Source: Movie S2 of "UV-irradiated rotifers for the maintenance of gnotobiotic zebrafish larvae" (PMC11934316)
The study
The authors look for a simple way to treat rotifers (Brachionus plicatilis), a live food for zebrafish larvae, so that they carry fewer bacteria when fed to larvae that are germ-free or hold known bacteria. They test UV light and antibiotics. Because larvae hunt by sight and respond to moving prey, they also check how the rotifers move after treatment.

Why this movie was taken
It is a representative recording of rotifers after four cycles of UV-C exposure (270–280 nm; each cycle 30 min on, 30 min off) in a stirred flask of 4 ppt NaCl. Movie S1 is the companion recording without UV. This is a single brightfield view with no fluorescent marker; rotifers appear dark on a light background. Movies like this were used to track individual rotifers and measure their speed. Filmed at 10 frames per second, with a clock printed from 0.00 to 44.80 s. Scale bar 1 mm; the methods give 6.5 µm per pixel.

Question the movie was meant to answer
After this UV treatment, do the rotifers move, how many of them, and how fast?

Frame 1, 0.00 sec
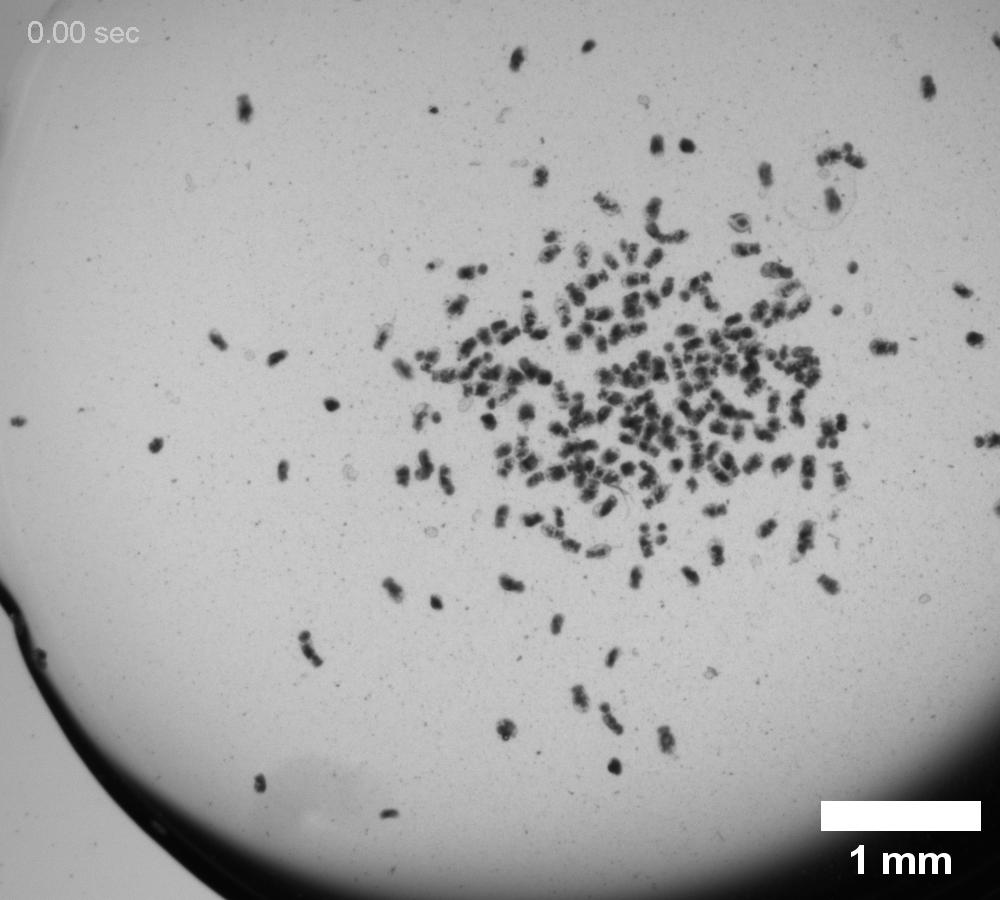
Each *Brachionus* is a small animal about 0.15 mm long here, with a transparent stiff lorica enclosing the gut, grinding mastax, ovary and a small nervous system. It normally swims and feeds with the corona, a ciliated crown whose beating pulls the body forward and draws in food; muscles retract the corona and foot. Females carry their eggs attached at the rear, and the small round bodies abutting many animals are probably such eggs.

UV-C forms pyrimidine dimers in DNA and can also damage proteins. Bacteria have little shielding and must replicate to persist, whereas adult rotifers have essentially non-dividing somatic cells, so their cilia could in principle keep beating despite DNA damage. The movie tests whether four cycles left that machinery working, since larvae strike at moving prey.

At the outset, most rotifers lie crowded in one patch of the drop, with scattered individuals around it. Dense, compact bodies show that most retain their internal tissues; a few pale outlines may be empty loricae or egg cases. The crowding could mean weakly swimming or immobile animals have settled together, but pipetting or attraction to light could also gather them. A still frame cannot separate live from dead animals; displacement in later frames will.

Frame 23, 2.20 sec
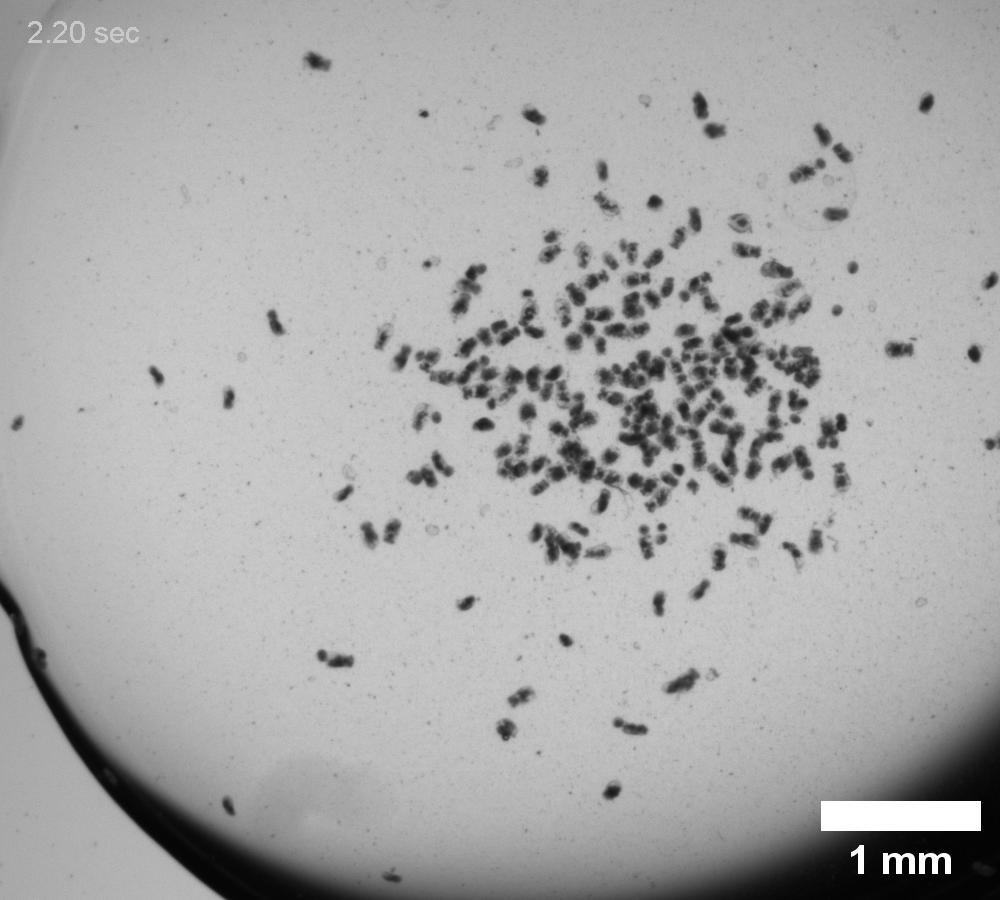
Many of the rotifers are alive and swimming after four UV cycles: their coronal cilia still propel them, and they can steer. Animals around the crowd travel on separate, curving paths. One far from the crowd arcs through roughly 0.6 mm in 2.2 s, near 0.3 mm/s or about two body lengths per second, while another swims back to the crowd's edge. Pale debris drifts only slightly, so a shared current cannot explain these divergent tracks. Ciliary beating runs on existing axonemes, dynein and ATP, so DNA lesions probably need not stop it soon after exposure.

Activity is uneven. Some animals that appear to carry eggs mainly pivot or advance slowly, perhaps because of the added drag. A few isolated dark bodies and many crowd members hold position, although parts of the crowd rearrange. Stationary animals could be injured or dead, but living *Brachionus* also anchor by the foot, and crowding restricts movement. This interval therefore shows that swimming persists, not what fraction survived.

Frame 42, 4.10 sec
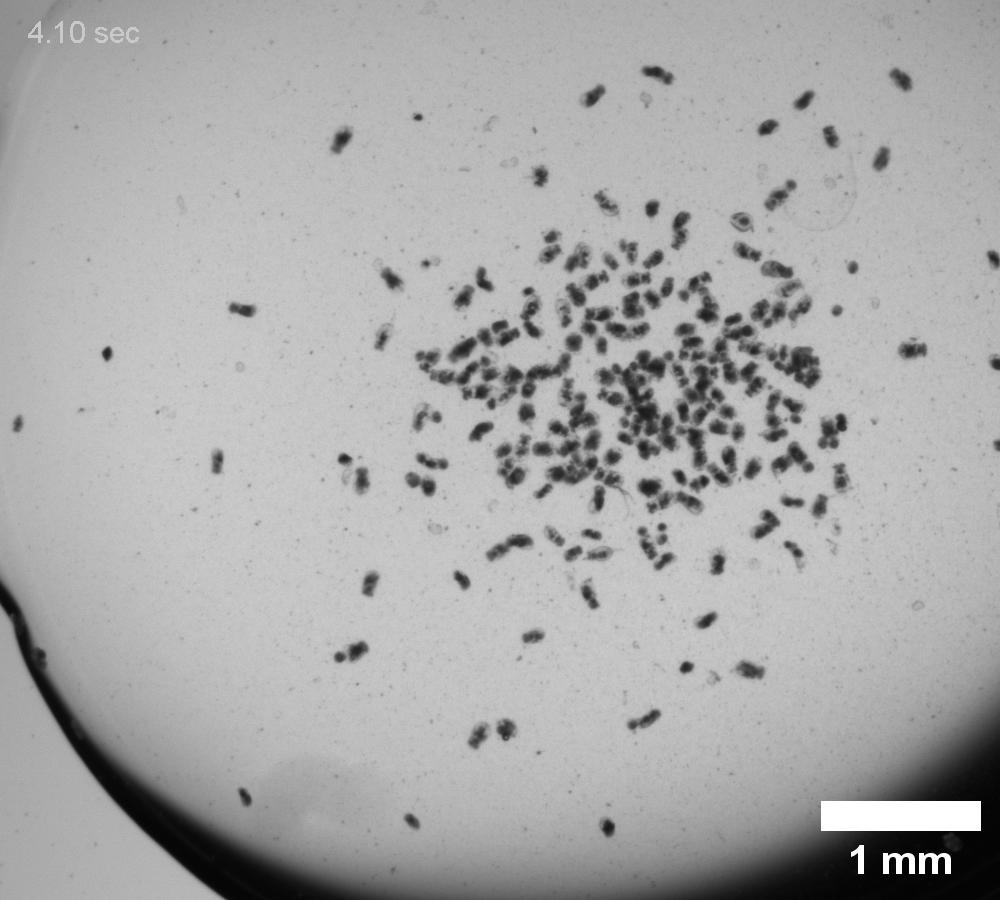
The free rotifers keep swimming continuously, each under its own control. Two that start almost side by side left of the crowd part in opposite directions, each covering about 0.35 mm in 1.9 s (near 0.2 mm/s), which a shared current could not do. Another, far above the crowd, bends steadily through a tight arc at about 0.3 mm/s, so its coronal cilia still give sustained, uneven thrust. A small knot below the crowd also opens out as members leave, so animals in contact are not necessarily incapacitated.

One isolated swimmer slows and becomes a compact dark body over the last half-second. It may have retracted its corona or tipped end-on; either way, a rounded still shape need not mean death. Apparent egg carriers again mostly pivot or advance at 0.1 mm/s or less, consistent with egg drag. Several scattered individuals have not moved; they may be attached, injured or dead. Whether UV slowed the swimmers needs the untreated recording.

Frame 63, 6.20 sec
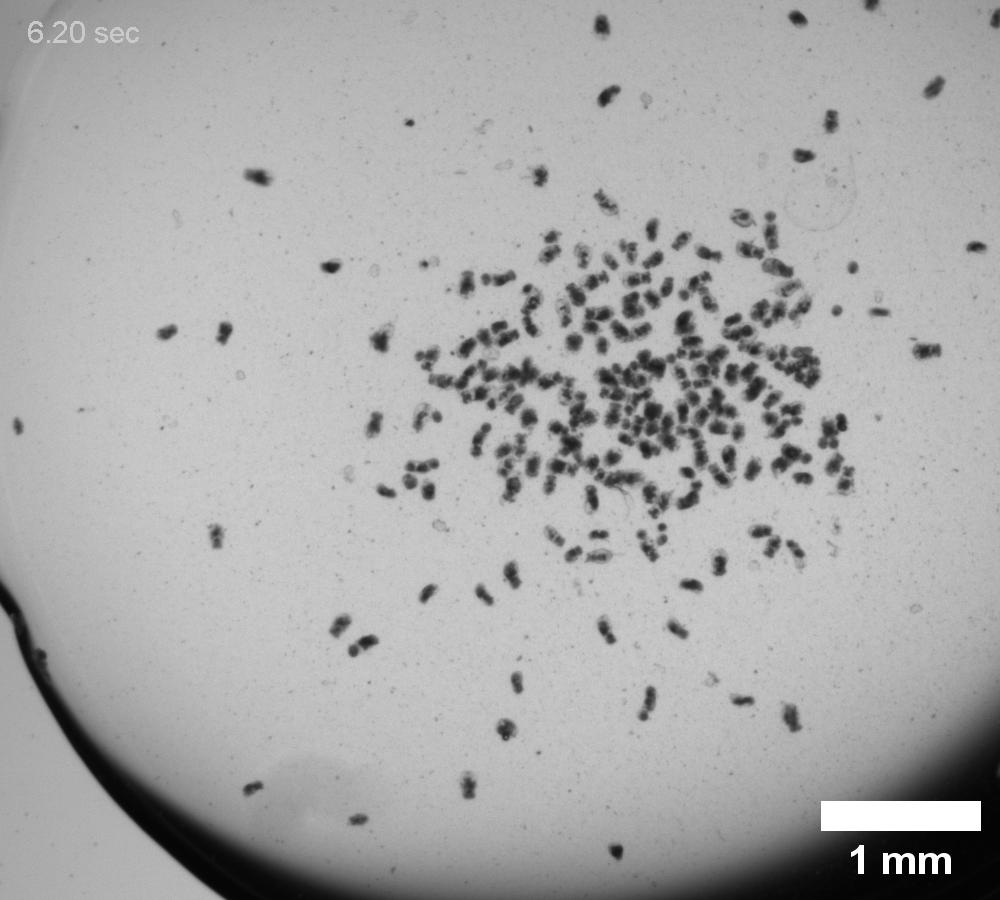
Swimming animals are still steering and still leaving the crowd, and two apparently inert bodies prove to be alive. The isolated rotifer that had slowed and looked compact lengthens again and swims inward, covering about 0.4 mm in 2.1 s (near 0.2 mm/s). It was therefore turning, tipped end-on or briefly contracted, rather than dying. A second compact body, just left of the crowd, also elongates and slips past a neighbour swimming the opposite way.

One rotifer leaves the crowd's left tip and reaches a pale, stationary individual, and a touching pair below the crowd separates. The upper-left swimmer arcs at about 0.25 mm/s and then speeds up slightly, so coronal thrust or path tilt varies within a single animal.

Several isolated animals remain fixed, and most of the crowd keeps its arrangement. A short still spell is thus a poor test of death, and a count of movers at any moment probably underestimates the living.

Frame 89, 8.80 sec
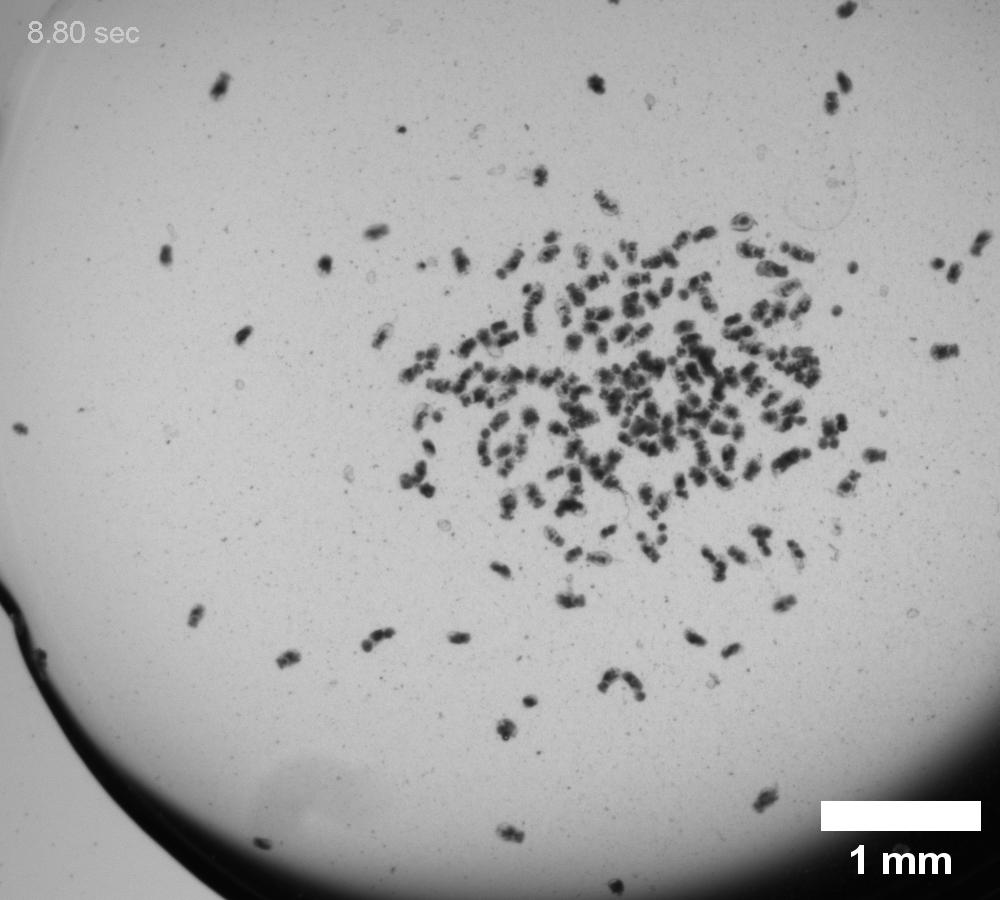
The swimming rotifers mostly travel in arcs and U-turns, so their coronal cilia still give sustained thrust and reorient the body. The animal that had reached the pale, motionless individual moves off, skirts a compact neighbour and curves back toward the crowd. It covers about 0.9 mm in 2.6 s (near 0.35 mm/s), while the pale one stays put. The upper-left swimmer continues its arc at about 0.25 mm/s, and another below the crowd makes a U-turn at similar speed. Such curves probably reflect the normally helical swimming of *Brachionus* flattened near a surface, or uneven beating across the corona; damage is not needed to explain them.

Traffic also runs inward, as one animal joins the crowd's left tip at about 0.17 mm/s. Within the crowd, some bodies shift and overlap, darkening one stretch, but most hold position. Another rotifer, previously swimming left of the crowd, now mainly pivots, so activity also varies within an individual.

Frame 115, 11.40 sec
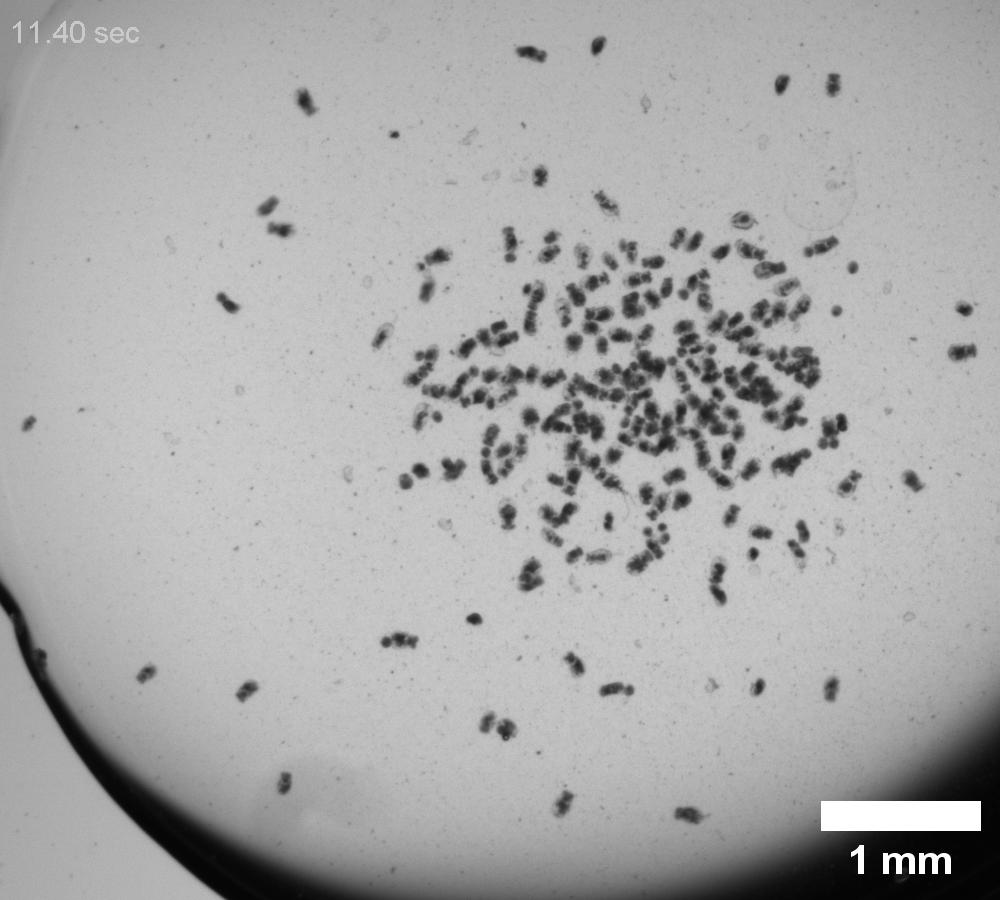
The crowd keeps exchanging members with the water around it, and motility extends into its interior. The dark overlapping stretch of bodies right of centre breaks up while overlap builds elsewhere, so some packed animals can still push past one another. At the lower edge, one swimmer makes a U-turn back inward. A broad animal also swims in at about 0.2 mm/s and stops against an egg carrier; its narrower lobe leads, so that lobe is its corona-bearing head and no egg trails behind it.

Single animals also change pace. One far-left rotifer goes from about 0.2 to nearly 0.4 mm/s as it turns, and the compact body beside it lengthens and speeds up past it the opposite way. Recovery of coronal thrust or a flatter swimming path could explain both.

Contact redirects or slows some animals without trapping them: the one curving toward the crowd meets another, they overlap, then separate. A dark body below the crowd and several loose individuals above it stay fixed, so their viability remains unresolved.

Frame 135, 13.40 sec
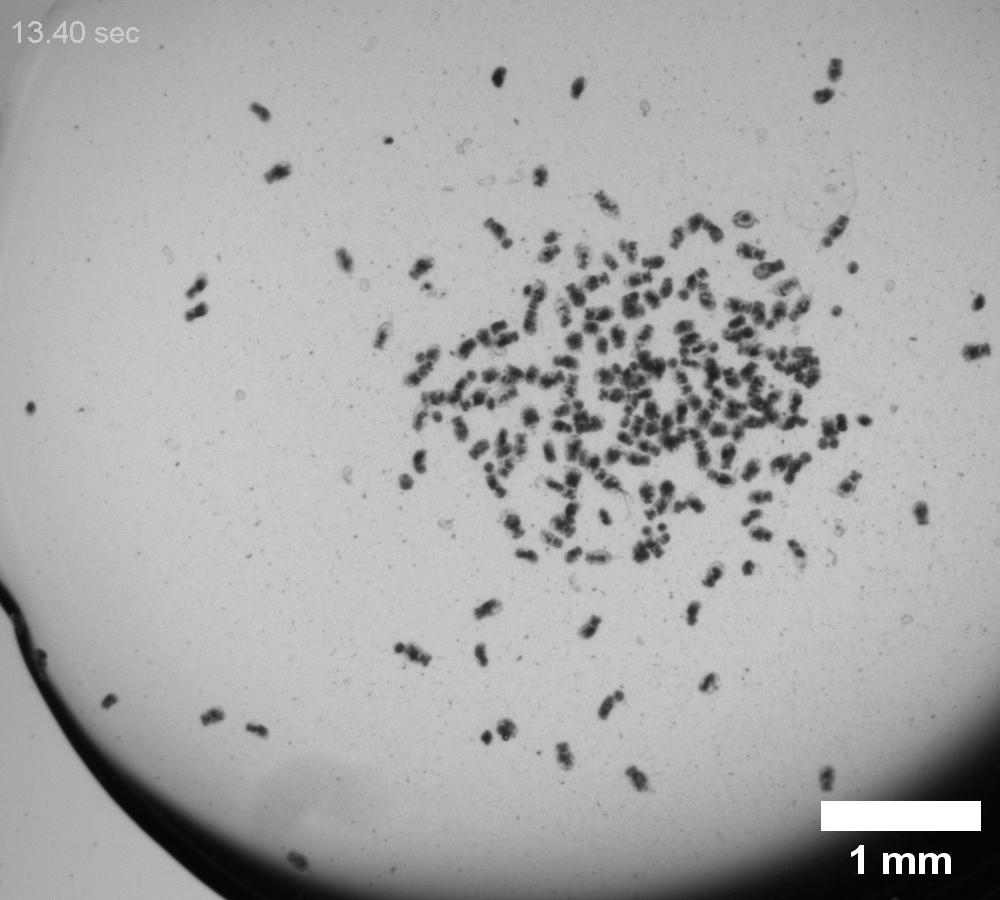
Rounded, nearly still rotifers continue to prove alive. A compact body below the crowd lengthens and moves off at about 0.1 mm/s, and another farther along lengthens through a U-turn at about 0.2 mm/s. The dark body I called fixed is a different animal and still has not moved. The reverse also occurs: its neighbour, the other member of a loose pair, shortens to a dark dot. Tipping end-on or withdrawing the corona by muscle could explain both changes, so compactness is a reversible posture or view, not a mark of UV death.

Swimmers still steer past one another: two at upper left pass in opposite directions at about 0.3 mm/s, while another leaves the crowd, turns beside the pale, unmoving individual and continues at about 0.35 mm/s. Two touching pairs below the crowd separate, so neither was permanently stuck. Apparent egg carriers nearby mainly pivot, again consistent with drag. Several loose animals above the crowd remain fixed and unresolved.

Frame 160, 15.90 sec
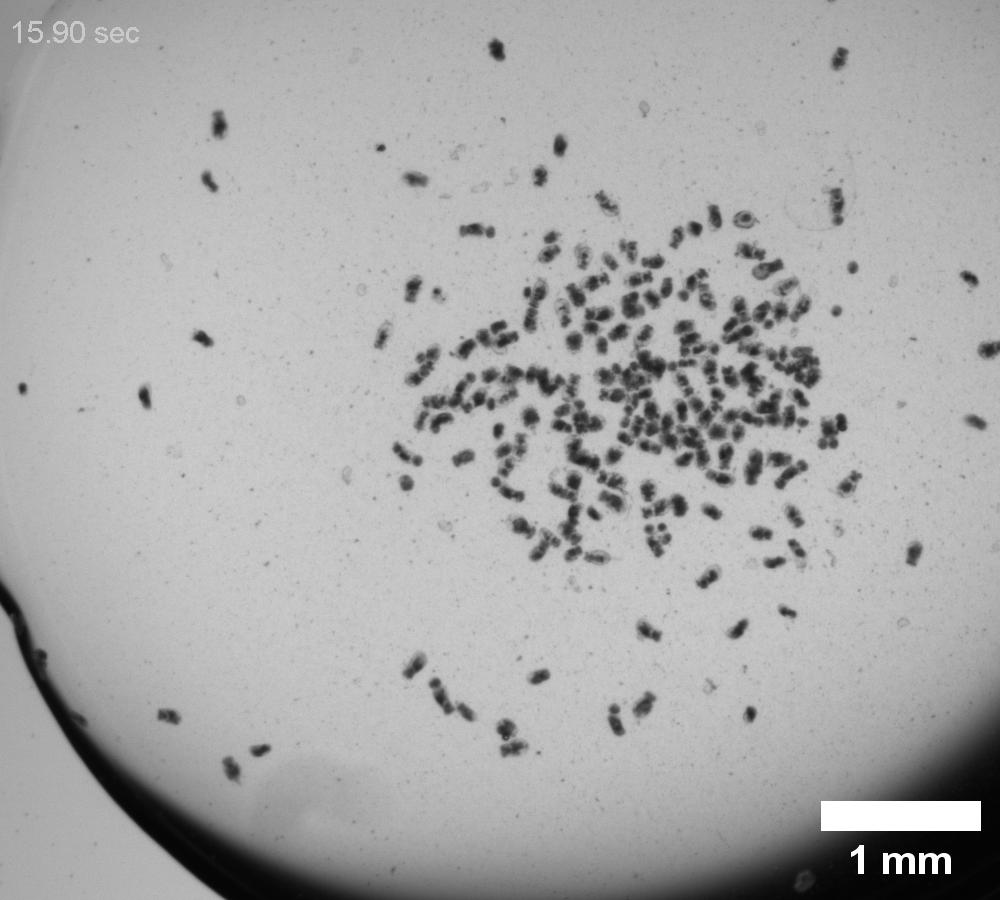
Another rounded rotifer proves alive: the animal that had shrunk to a dark dot in the loose pair below the crowd lengthens at about 14.6 s and swims off at about 0.15 mm/s, while its partner stays put. A swimmer farther right does the reverse, slowing from roughly 0.25 to 0.1 mm/s as it becomes compact through a U-turn.

Swimmers keep turning, some one way and some the other. The two at upper left pass side by side, then bend apart, which favours individual control of ciliary thrust or body tilt over a shared eddy. A rotifer leaving the crowd's right edge accelerates from about 0.2 to 0.4 mm/s, perhaps because crowding no longer hinders it.

One body slides out of the knot at the lower edge. The apparent egg carrier below mainly pivots. Several bodies above the crowd remain fixed; two small round ones to its upper right could be shed eggs, so they should not automatically count as immobile adults.

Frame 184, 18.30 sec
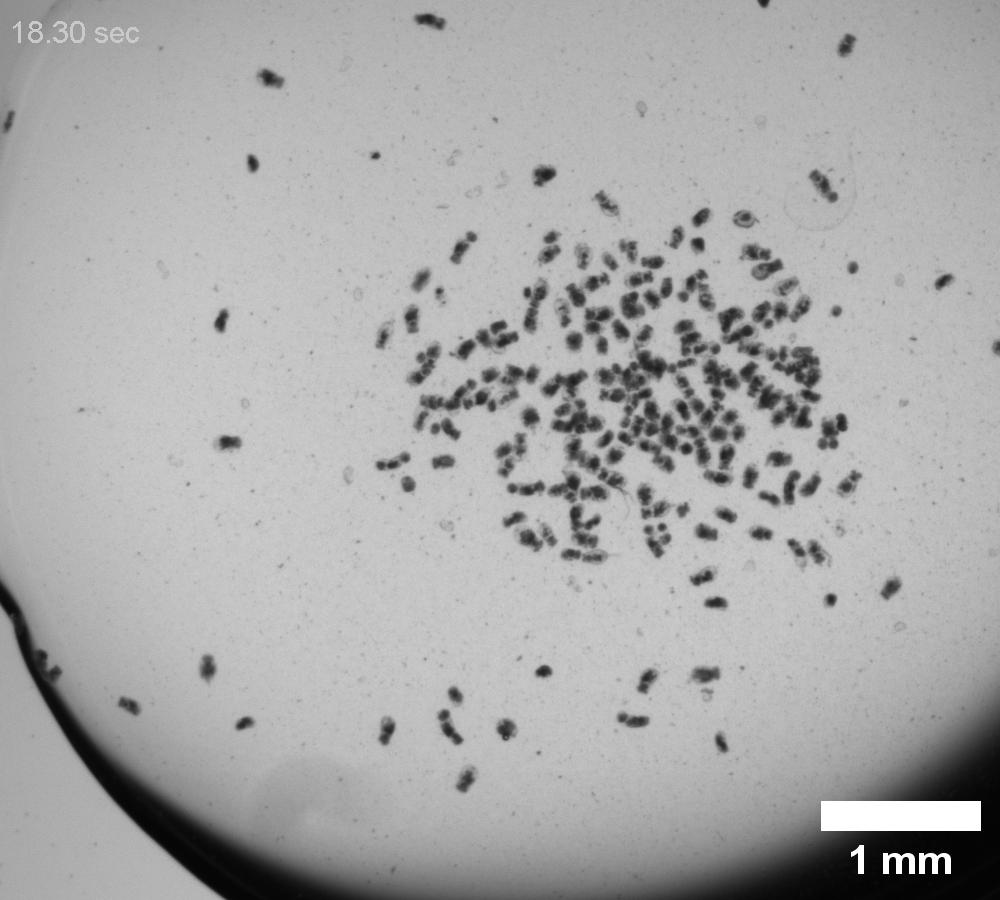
Coronal thrust now mostly turns egg carriers rather than driving them forward. Below the crowd, one swings through nearly a right angle while its egg end shifts only slightly. The front-mounted corona is probably turning the body around the rear, held back by egg drag or by an attached foot.

Unburdened swimmers still cover ground. One above the crowd curves close past a carrier and runs back along the crowd's left side at about 0.3 mm/s. The two at upper left bend in opposite senses, at about 0.2 mm/s.

Contact has mixed outcomes. Two swimmers below the crowd nearly touch and separate, and one member of a touching pair leaves at about 0.15 mm/s while its rounded partner stays put. Above the crowd, a swimmer moves onto a stationary animal and they still overlap. Such stops could help build clusters, but this one is too brief to show lasting attachment.

Two more swimmers below the crowd become compact and nearly halt. The two small round bodies remain fixed, still consistent with shed eggs.

